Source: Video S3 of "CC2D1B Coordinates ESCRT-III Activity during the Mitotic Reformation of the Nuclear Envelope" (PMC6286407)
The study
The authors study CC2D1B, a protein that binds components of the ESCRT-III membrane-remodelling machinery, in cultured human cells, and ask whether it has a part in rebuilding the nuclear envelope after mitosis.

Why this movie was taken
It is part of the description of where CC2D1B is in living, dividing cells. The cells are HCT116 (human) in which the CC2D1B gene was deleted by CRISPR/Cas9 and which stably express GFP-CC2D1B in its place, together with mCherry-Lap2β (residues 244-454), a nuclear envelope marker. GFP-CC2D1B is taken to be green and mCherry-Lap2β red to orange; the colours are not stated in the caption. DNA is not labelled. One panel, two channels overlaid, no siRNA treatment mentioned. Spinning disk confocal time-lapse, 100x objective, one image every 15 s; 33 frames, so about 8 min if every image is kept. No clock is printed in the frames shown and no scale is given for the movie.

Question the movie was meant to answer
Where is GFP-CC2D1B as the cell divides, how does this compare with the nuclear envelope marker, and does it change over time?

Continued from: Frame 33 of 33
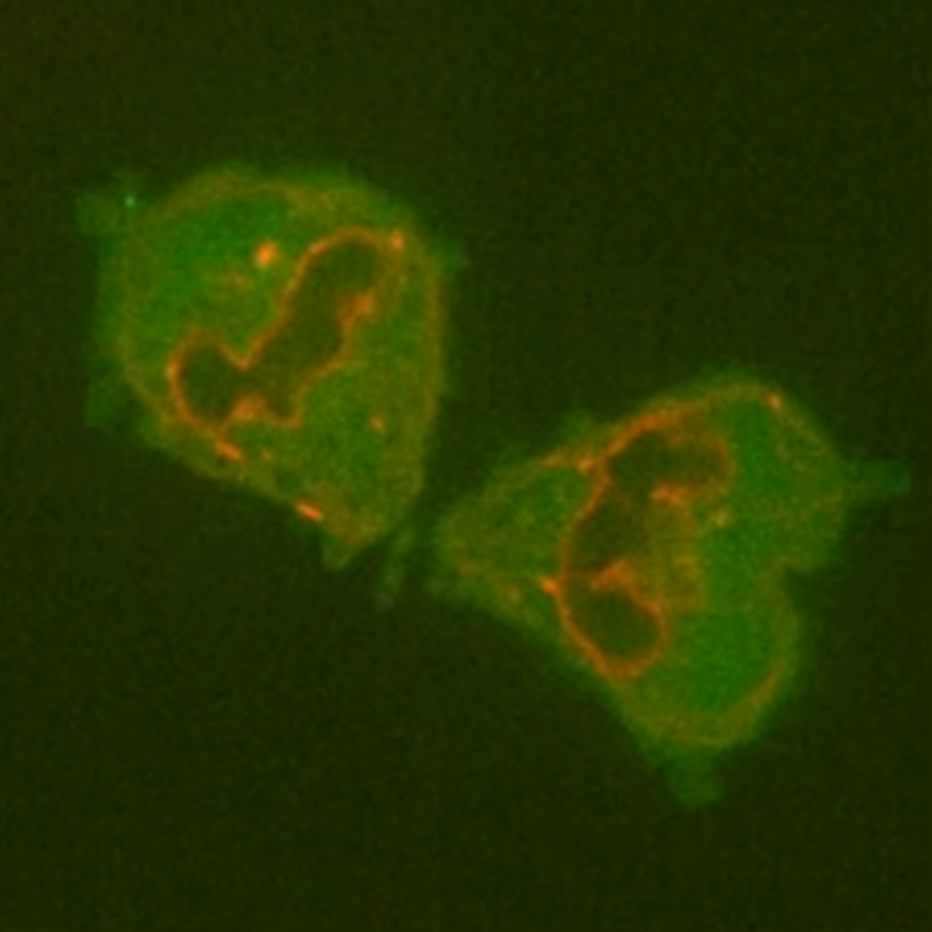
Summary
A dividing human cell rebuilds two nuclear envelopes from ER membrane, and CC2D1B visits them briefly during closure. Times assume every 15-s image was kept. At 0 min, probably in anaphase, Lap2β lies in peripheral ER sheets and CC2D1B is diffuse. By 1 min the furrow begins and membrane first engages chromatin. By 2 min Lap2β arcs wrap the edges of both chromatid sets, while their centres stay bare, probably because spindle microtubules block access. From about 2:45, CC2D1B puncta appear on these arcs. Between 3:30 and 4:45 membrane closes most visible gaps, and puncta peak while the furrow narrows to a thin bridge. CC2D1B stays where the first nucleus's pole-facing membranes joined for over a minute after they met, then leaves by about 5:15. The sister keeps several weaker puncta until about 6:15, and one fading spot until about 7:30. At 8 min both rims look largely continuous and CC2D1B is again mainly cytoplasmic. This fits transient work with ESCRT-III at holes, but neither ESCRT-III nor sealing is shown directly. The same study reports that CC2D1B leaves about 5 min before CHMP4B, so its departure need not mark the end of ESCRT-III action.

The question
The movie answers the localisation question clearly for this one cell. GFP-CC2D1B is mainly cytoplasmic and excluded from chromatin throughout. Lap2β reaches chromatin first, without clear CC2D1B enrichment (frames 5-9). CC2D1B then joins it as discrete puncta, not a uniform rim (from frame 12, strongest around frames 15-19), and leaves as closure finishes (frames 21-31), with no spot detectable on either rim in frames 32-33. Recruitment is therefore later and shorter-lived than Lap2β's. The movie only partly supports a role in closure: some puncta coincide with gaps, others sit on rim that already looks closed, and a single plane without ESCRT-III, microtubule or functional readouts cannot show what CC2D1B does.

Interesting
1. The sister's pole-facing indentation keeps CC2D1B foci after its midzone-facing rim is smooth and the first nucleus is nearly clear. Persistent microtubules, perhaps near the centrosome, could delay local closure. In a companion movie with labelled microtubules, apparently of the same GFP fusion, foci gather beside the polar microtubules at the chromatin, which suits this idea. The delay is clear in this cell; the cause is a guess, and the diffuse Lap2β there may be tilted membrane rather than a hole. Label tubulin, centrosomes and CHMP4B, and repeat in three dimensions across many cells.

2. Bright Lap2β bodies gather on the pole side of both nuclei (from about frame 16) and touch the rims late (sister frames 25-27, first nucleus frame 30) before standing clear, without matching CC2D1B. They are probably compact ER passing the rim, but could be folds or surplus envelope. I am moderately sure they are real, but unsure whether any comes from the envelope. Volume imaging, photobleaching for continuity and correlative electron microscopy would distinguish these.

3. CC2D1B shows no visible enrichment at the narrowing bridge, although ESCRT-III acts there in other work. CC2D1B might be selective for the envelope, but abscission usually occurs much later and the bridge becomes hard to follow, so confidence is low. Follow CC2D1B and CHMP4B for hours, through abscission.

